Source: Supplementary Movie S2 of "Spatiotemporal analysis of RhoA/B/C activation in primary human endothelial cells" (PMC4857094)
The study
The authors build FRET sensors for the closely related GTPases RhoB and RhoC, based on an existing RhoA sensor, and use them to follow where and when each is active in living primary human umbilical vein endothelial cells (HUVEC).

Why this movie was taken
To test the sensors with a stimulus that does not act through a GPCR. Nocodazole (5 µM) blocks microtubule polymerization, which releases the microtubule-bound exchange factor GEFH1. In the matching figure it is added at 3:00 min. Widefield YFP/CFP ratio images are colour coded: warm colours mean a high ratio (more active GTPase), blue/purple a low ratio. Three fields sit side by side, each with its own colour scale (1.20-2.37, 1.28-3.21, 1.15-1.95). They are not labelled; they are probably RhoA, RhoB and RhoC wild-type sensors, left to right. The printed clock runs from 00:00:00 to 01:14:30 (h:min:s, although marked "sec"), about 30 s per frame. The scale bar has no printed length (25 µm in the matching figure).

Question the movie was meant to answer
Does the sensor ratio change after nocodazole, where in the cell and for how long, and how does this relate to changes in cell shape?

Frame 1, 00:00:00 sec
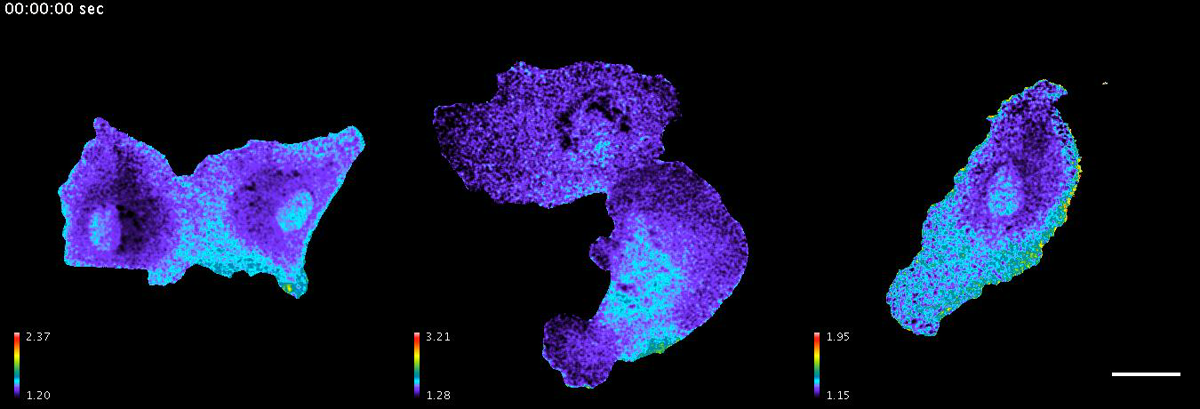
These are primary human endothelial cells, which line veins and use Rho GTPases to set how hard they pull on their surroundings and each other. Exchange factors (GEFs) load Rho with GTP and GAPs switch it off. Active Rho drives ROCK and formins, and so myosin contractility and actin assembly. Intact microtubules hold one activator, GEF-H1, inactive. Nocodazole, due at about 3 min, should free it and test whether each sensor (probably RhoA, RhoB and RhoC) responds without a receptor signal.

Before the drug, the cells are well spread and show mostly low sensor ratios, so Rho signalling is at a low, uneven resting level. In the probable RhoA pair, the ratio is higher in the region between the nuclei and along one margin, peaking at a small protrusion. The crescent-shaped cell in the probable RhoB field has low activity across its broad convex lamella and more in its body, with a small peak at one edge. The probable RhoC cell has a raised ratio at one end and along one flank, perhaps a contractile rear, although a still frame cannot show its direction of travel. The slightly higher ratio over some nuclei may reflect sensor distribution or cell thickness rather than Rho activation. Because the scales differ, each field is best compared with its own baseline.

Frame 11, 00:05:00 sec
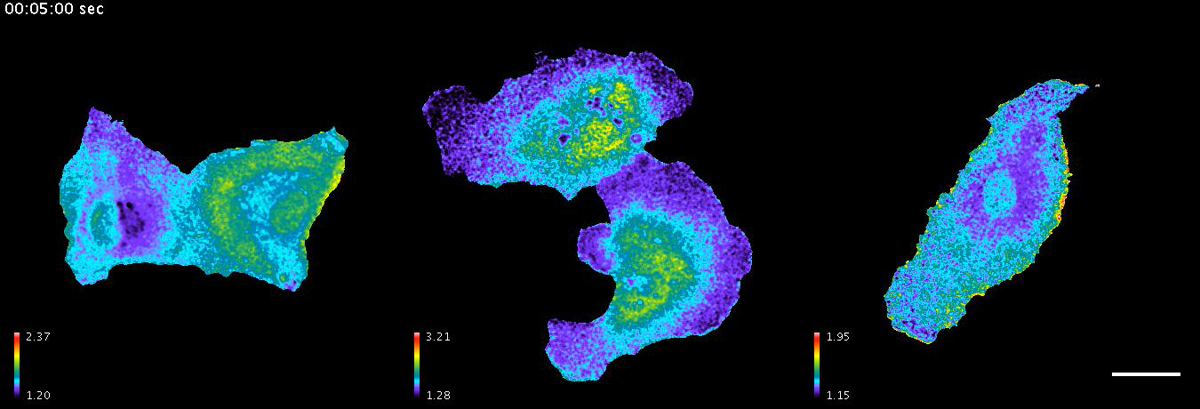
Active Rho is now building up in all three fields, as expected if collapsing microtubules release GEF-H1. The resting pattern holds through 3:00. By 3:30, about 30 s after the stated drug addition, the probable RhoA and RhoB ratios have begun to rise, and they keep climbing to 5:00, too sustained for resting flicker. The probable RhoC cell starts about a minute later, near 4:30, mainly around its nucleus and in its upper half.

In the RhoA pair, one cell responds strongly in a broad arc around its nucleus and along its free margin. Its neighbour starts at the same time but gains only about half as much, perhaps because it loses fewer microtubules or has less available GEF-H1. Both RhoB cells activate from the cell body outward and leave the thin lamellae low. GEF-H1 may be released where microtubules are densest, or RhoB sensor may be concentrated on central membranes; widefield images cannot separate these.

Shape changes little. The strong RhoA responder's pointed corner draws in, but it was already withdrawing at a similar speed before the drug, and the lower RhoB cell's low-RhoB horn shortens a little; activation therefore precedes any major contraction. The small resting edge peaks in the RhoA and RhoB fields faded before the drug, so they were transient.

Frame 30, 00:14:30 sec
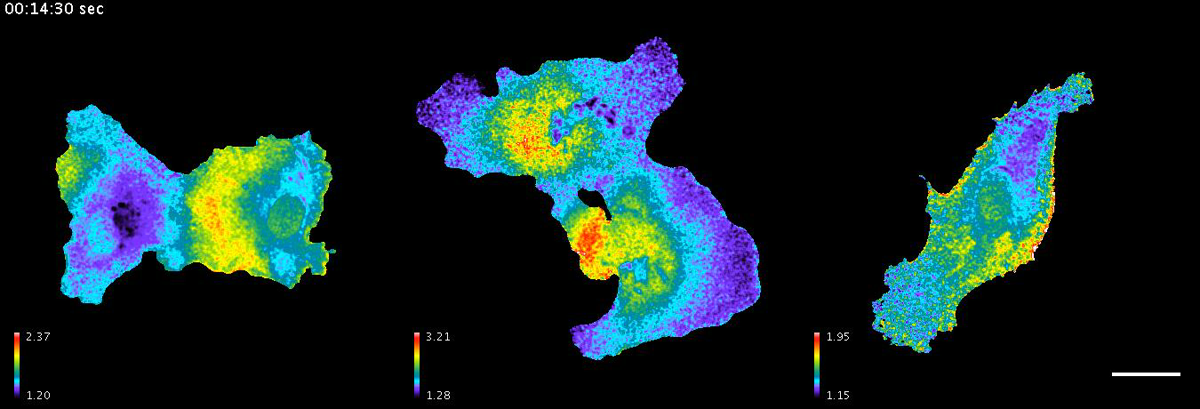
Rho activity keeps climbing, more slowly, and becomes lopsided within each cell as contraction begins. In the strong RhoA responder, activity concentrates in a band between its nucleus and its neighbour, while its free margin loses its peak and draws in raggedly. The neighbour levels off by about 10:00 at roughly half the responder's level, with its highest patch at its far edge.

The lower RhoB cell changes most. Its small, initially inactive lobe meets a low-RhoB process of the upper cell by about 8:30, then activates from its base outward to the field's highest ratio. Active RhoB on membranes moving into the lobe, or new activation there, could explain this. At the same time the horn at the crescent's other end loses about half its area while its own RhoB stays low to modest, so this retraction is not driven by high RhoB at the retracting edge; tension from the active cell body, loss of adhesion or another Rho could pull it. The broad lamella opposite stays low and edges outward late in the interval.

The RhoC cell makes most of its gain by about 7:30, then concentrates activity along its flanks and beside its nucleus. It narrows, lengthens slightly and leaves a thin spike, probably a retraction fibre. High RhoC at these indrawn flanks fits ROCK–myosin pulling, although myosin is not imaged.

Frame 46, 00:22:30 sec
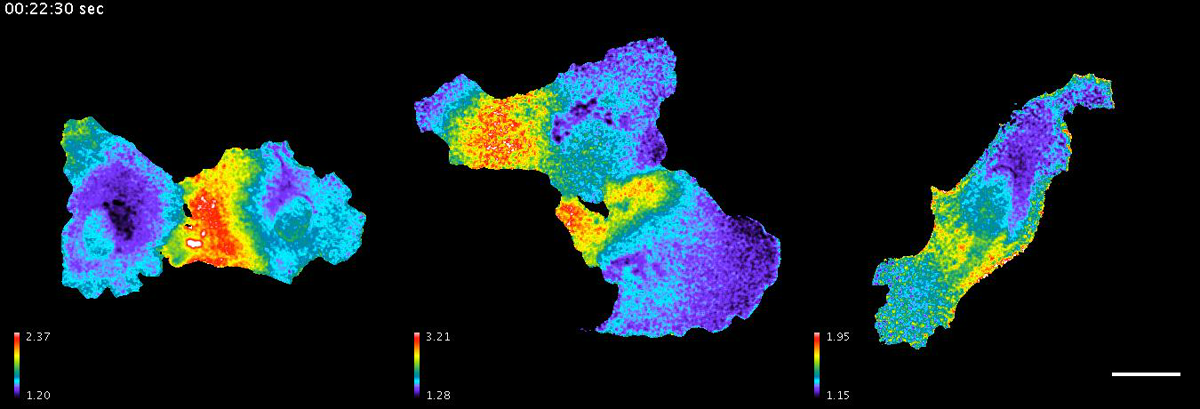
The cells are now sorting Rho activity into high and low sides rather than simply gaining more: the RhoA and RhoB field averages peak at about 19:30, and RhoC is already level. In the strong RhoA responder, the band facing its neighbour climbs to the top of the scale while small gaps open along their contact, consistent with contractile pull on the junction. A compact, sharply bounded spot within this band appears by about 18:00 and goes off scale; it may be a membrane fold or sensor-rich inclusion rather than ordinary RhoA activation. From about 17:00, the opposite margin reverses its earlier retraction and pushes out a low-RhoA lobe.

In the upper RhoB cell, activity shifts off the nucleus into a flank whose outer lobe shrinks. In the lower cell, it clears from much of the body and remains in the corner facing its neighbour, while the broad low-RhoB lamella spreads. The contracting lobe itself passes its peak. The horn finishes collapsing to a point with a thin fibre, still without high RhoB.

RhoC stays high along the lower flanks but falls in the narrowing upper arm. Neither narrowing nor the horn's collapse requires high activity of the imaged isoform at that place.

Local Rho–Rac antagonism probably sharpens this split, though Rac is not imaged; uniform GEF-H1 release alone would not explain it.

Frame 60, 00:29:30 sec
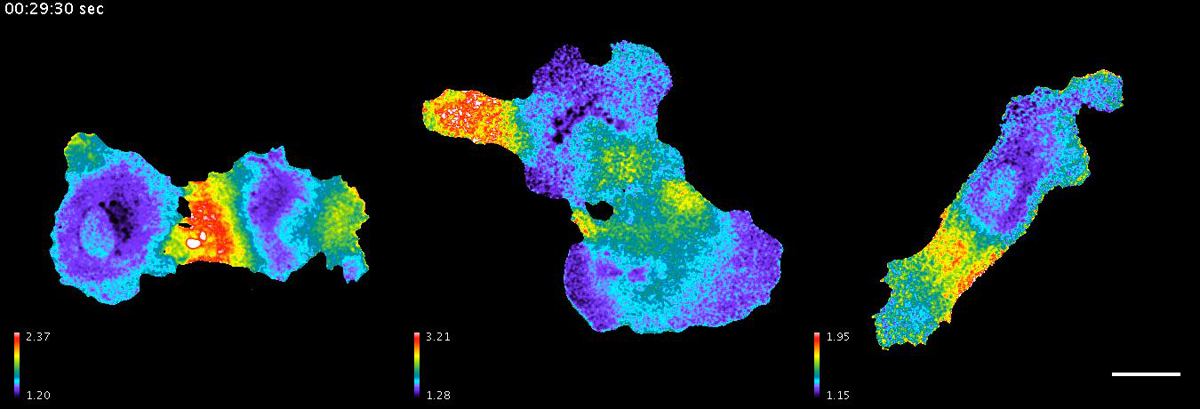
The cells' Rho polarity now shows itself to be mobile: zones of high activity travel and reform, and margins change behaviour with them.

In the strong RhoA responder, the junction-facing band stays high but narrows as the gaps beside it enlarge. The opposite lobe, which had advanced with low RhoA, stops spreading at about 24:00, and RhoA then rises there from about 25:00. Activation thus follows the arrest rather than visibly causing it; falling Rac activity could end protrusion and let Rho rise. A small low-RhoA bulge still pushes out at the lobe's corner.

In the upper RhoB cell, activity moves to the tip of the flank, which shrinks to a stub while low-RhoB lobes push out near its base. The lower cell's contracted lobe thins to a strand beside the gap, and a low-RhoB lamella fills its concave side, fastest after about 27:00. Its body and the nuclear region above regain moderate activity, while its broad lamella stops growing at about 26:30.

RhoC gathers into a band across the narrowing, lengthening cell behind the nucleus.

Freed GEF-H1 probably keeps Rho excitable, with local feedback deciding where it fires; in U2OS cells, nocodazole likewise stimulates Rho dynamics rather than simply raising the baseline (PMC7710677).

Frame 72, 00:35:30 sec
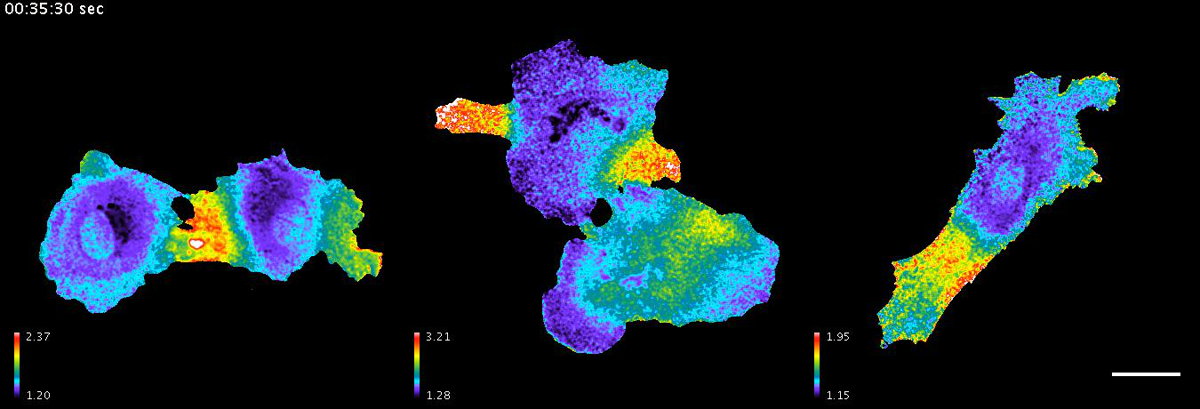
RhoB activation now relocates to a cell–cell contact, and the contact opens, the clearest link so far between local activity and shape. In the upper RhoB cell, the moderate patch noted near the nucleus intensifies from about 30:30 and shifts to the margin facing its neighbour. A gap appears beside it by 31:30, and by 35:30 the lobe has drawn free at its outer end. RhoB-driven actomyosin pull probably strains the junction, although loss of adhesion could also let the lobe recoil. The opposite stub keeps shrinking with its tip at the top of the scale, while low-RhoB margins spread between these two active poles.

The lower cell reverses its polarity: RhoB roughly doubles in its formerly quiet broad lamella, which had already stopped advancing and now slowly draws back, while the newer low-RhoB lamella extends on the other side. Here rising RhoB accompanies early retraction rather than the end of protrusion.

In the RhoA responder, the junctional band weakens and narrows, and the low-RhoA corner bulge extends before activating. The neighbour's far patch shrinks.

RhoC stays high in the tapering rear, while low-RhoC, spiky protrusions form at the other end.

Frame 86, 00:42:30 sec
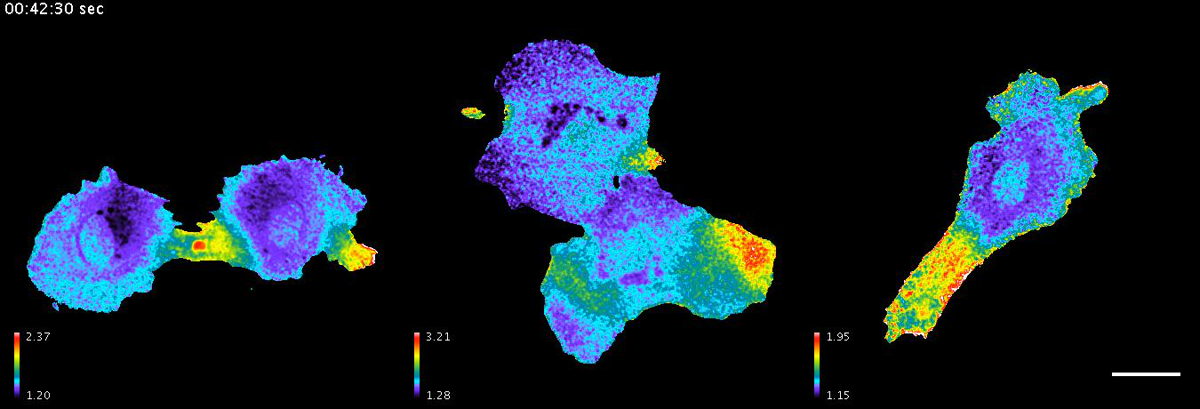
The cells are now clearing their RhoB-high extensions while RhoB-low margins refill the space, so the contact opened earlier largely reseals. The upper RhoB cell's near-maximal stub thins until, at about 40:00, its outer part separates; the base retracts by 41:30 and a low-RhoB lobe spreads beside it. Sustained actomyosin pull on an anchored tip probably drew it out, though a thread too thin for the ratio mask may persist. At the contact, this cell's active lobe shrinks and its RhoB falls, while the lower cell's low-RhoB margin advances and closes the gaps.

The lower cell's RhoB leaves its centre for the broad lamella's end, intensifying from about 38:00; moderate activity also invades the newer lamella, whose flank draws in as its low-RhoB tip extends.

The RhoA contact narrows to a weakening bridge after its upper strand parts. The corner bulge, now RhoA-high, retracts slightly.

RhoC fills more of the thinning tail, while the low-RhoC front broadens.

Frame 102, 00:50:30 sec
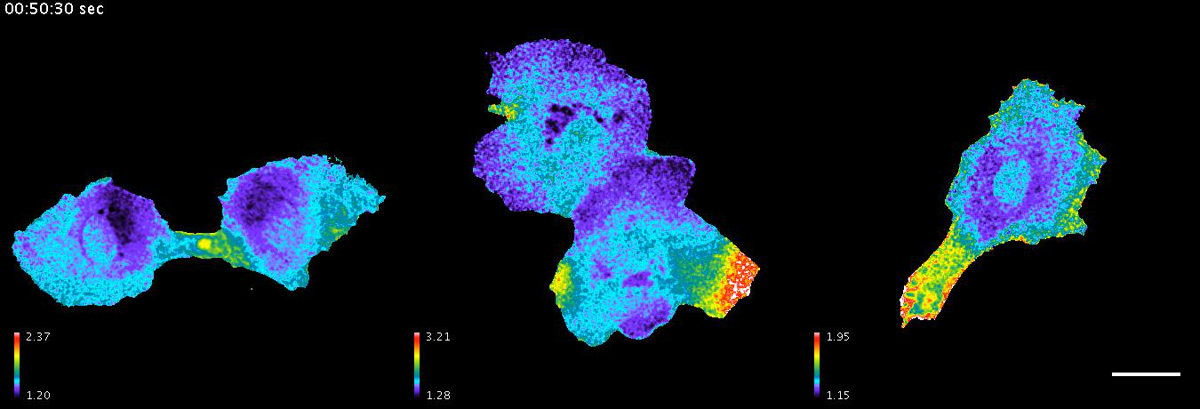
The cells are resolving their RhoB-high zones into retraction and starting new RhoB-low protrusions elsewhere. In the lower RhoB cell, activity sweeps to the very end of the broad lamella, exceeding the colour scale from about 44:30 and most extensively near 47:30. That end narrows and draws in as RhoB rises, and keeps doing so past the peak, so activation accompanies retraction from its start. A second, smaller pole sharpens on the opposite flank, while the newer lamella loses its low-RhoB state and shortens. From about 48:00 a fresh RhoB-low lobe pushes out between these poles, probably where Rac-driven actin assembly escapes Rho inhibition.

At the contact, the upper cell's active lobe disappears as its neighbour's RhoB-low lamella advances. The apparently separated stub is drawn back and visibly rejoined by 48:00, so it was probably never severed.

RhoA declines in the thinning bridge and, after retraction, in the corner bulge, while outer margins spread; what remains in the bridge is mainly the compact spot seen earlier in the broad contact. RhoC reaches its highest level in the tail just as tail retraction gathers speed; the front's RhoC-edged finger retracts.

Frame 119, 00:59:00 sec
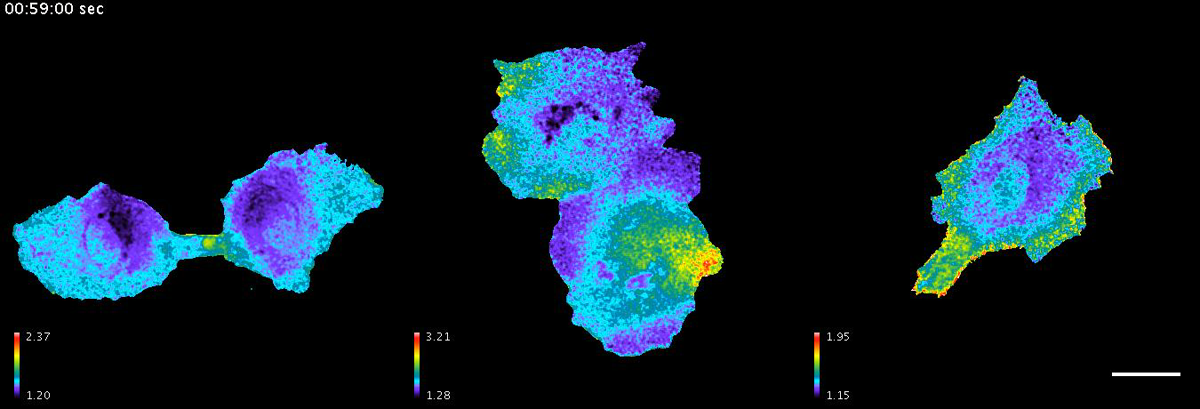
The lower RhoB cell has now reeled in its most active extension and is redistributing RhoB activity. The lamella end falls from above scale as it shrinks to a small knob, while activity spreads back over the cell body, clearly from about 56:00. Active RhoB may return with the retracting membrane, or be loaded anew centrally. The opposite pole shrinks to a thin margin, stays high there until about 55:30 and is gone by about 57:30. A RhoB-low lamella bulges from the contact side from about 54:00 and creeps down over that flank as the pole disappears, so loss of activity and protrusion overlap there. The newer RhoB-low lobe also spreads.

The upper cell absorbs its stub by about 52:00, then RhoB rises in the lobes flanking that site and later along its lower margin. Its opposite, RhoB-low margin becomes notched and spiky, so retraction does not always need high local RhoB; distant tension or another Rho could pull it.

RhoC falls in the tail as it shortens, but rises along the margins near its base; the front narrows to a point. RhoA declines only slightly further, with its focus in the persistent bridge.

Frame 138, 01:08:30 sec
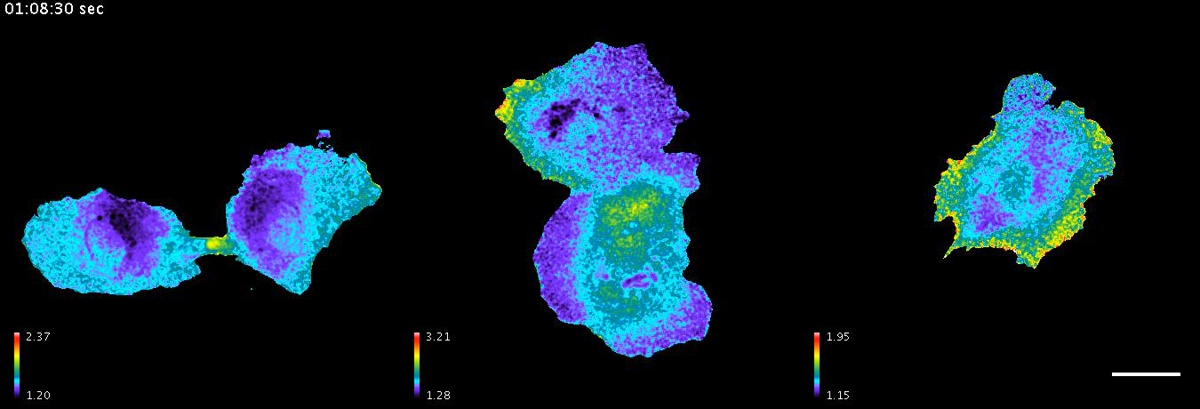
The RhoB and RhoC cells now complete their retractions, and RhoB activity subsides where contraction has finished. In the lower RhoB cell, the knob is absorbed by about 01:04:00. RhoB then falls along that margin, leaving a moderate central patch that also weakens by 01:08:30, while RhoB-low lamellae broaden on both sides. Inactivation by GAPs or dispersal of active RhoB from the absorbed membrane could explain the fall.

The upper cell's separate RhoB-high lobes merge into one band as that margin draws in and straightens; activity then peaks at its outer corner. The notched, RhoB-low margin opposite partly fills in, so its retraction was temporary.

The RhoC tail is absorbed by about 01:05:30, leaving a thin spike. RhoC drops at the former tail base but stays high around the flanks, while the pointed front rounds into a RhoC-low lobe: local shutdown, not global recovery.

RhoA remains focally high in the bridge, which shortens as the responder's neighbour spreads along it and withdraws its far edge.

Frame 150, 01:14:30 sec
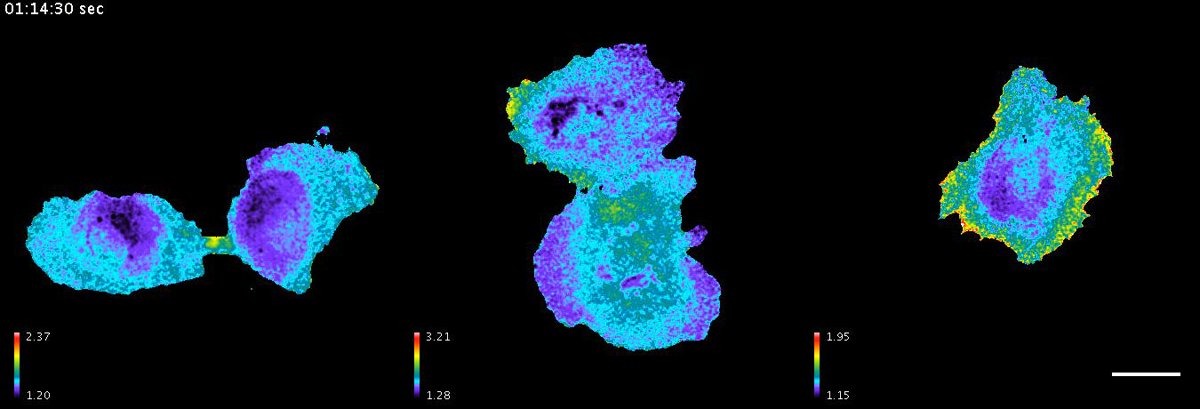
At the end of the recording, Rho activity is lower at several former hot spots but remains local and mobile, so the nocodazole response has neither stayed uniformly high nor fully reset. In the lower RhoB cell, the central patch keeps weakening and the lower-flank lamella edges outward. From about 01:11:30 a RhoB-low process also sprouts from the concave flank, first thin, then knob-like: perhaps a small bleb, or a new Rac-driven protrusion. The upper cell's peak shrinks as its outer corner draws in. Where its remaining RhoB-active margin meets its neighbour, tiny gaps open from about 01:13:30, consistent with renewed pull on the contact.

RhoC stays high along the flanks and drops around the nucleus, but rises moderately in the front lobe as that lobe lengthens and its side notch fills. Low RhoC is therefore not strictly required for extension.

The RhoA bridge persists but weakens, and both cell bodies change little. Without a vehicle control here, some late cycling could be spontaneous.

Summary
Intact microtubules keep GEF-H1 inactive; nocodazole should free it to load Rho with GTP and so drive ROCK–myosin contraction. These endothelial cells began spread, with low, uneven sensor ratios (0:00). RhoA and RhoB rose from about 3:30 and RhoC about a minute later, before major shape change. By 14:30–22:30, activity had polarised: RhoA in a band facing the neighbouring cell, RhoB in flanks and lobes, and RhoC along the rear flanks, while margins with low Rho activity often spread. Yet the lower RhoB cell's horn collapsed with low local RhoB. The zones then moved. RhoB rose at a cell–cell contact that opened by 31:30 and largely resealed by 42:30. It later peaked above scale at the end of the lower cell's broad lamella (47:30), which shrank to a knob and was absorbed by about 1:04. The broad RhoA contact thinned to a bridge and the RhoC tail was absorbed by about 1:05:30. At 1:14:30, many hot spots had subsided, but local activity remained. Local feedback, probably including Rac antagonism, may steer these cycles.

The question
Largely yes for timing and place, not for mechanism. Field-average ratios rise from about 1.37 to 1.61 (RhoA) and 1.51 to 1.91 (RhoB), both peaking near 19:30, and from 1.30 to 1.43 (RhoC, 14:30–17:00). At 1:14:30 they are about 1.45, 1.74 and 1.40, so none returns fully to baseline. In the companion Movie S1, whose stimulus is not labelled, the ratios jump within about half a minute, higher at the periphery, and decay substantially by 10 min; here the response starts centrally in most cells and lasts over an hour. It is local and shifting (22:30, 35:30, 59:00). The imaged cell area shrinks by about 13–17%. High activity often accompanies or precedes retraction, as other work finds for RhoA (PMC8942371), and low activity often marks protrusion, with exceptions. There are few cells, unlabelled fields, different scales, and no vehicle control or GEF-H1 perturbation; bleaching is also unchecked. Neither the mechanism nor quantitative isoform differences can be settled.

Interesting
1. RhoB zones migrate to the ends of extensions, peak while these retract, and fall as they are absorbed. This could reflect an excitable signal that contraction resets; in U2OS cells, GEF-H1 amplifies Rho activity and myosin feeds back negatively (PMC7710677). Membrane carrying active RhoB is an alternative. The pattern is clear; its cause is uncertain. Blocking ROCK or myosin, and tracking total RhoB in TIRF, would separate these explanations.

2. The RhoA pair stays joined by a bridge that narrows from a broad contact, to about a fifth of its starting width, so a late division bridge is unlikely. Its focal signal is a compact spot that formed by about 18:00, before most of the narrowing. The bridge may be a tensed adherens junction or a tether; the spot may be a membrane fold, a sensor-rich inclusion or real RhoA signalling. The persistence is clear; the identities are not. VE-cadherin staining, the separate CFP and YFP images, and laser cutting to test tension would help.

3. Some protrusions stop before or as Rho rises. The RhoA lobe halts at about 24:00 and activates from 25:00; the RhoB lamella halts at about 26:30, just after a slight rise begins, and retracts from 28:00. Rho may therefore take over a margin whose protrusion is already failing rather than stop it. The late RhoC front lengthens as activity rises, consistent with RhoC activity during protrusion elsewhere (PMC3818223). I am moderately confident of the timing, which rests on few margins. Multiplexed Rac and Rho sensors, edge tracking and local photoactivation would test this.

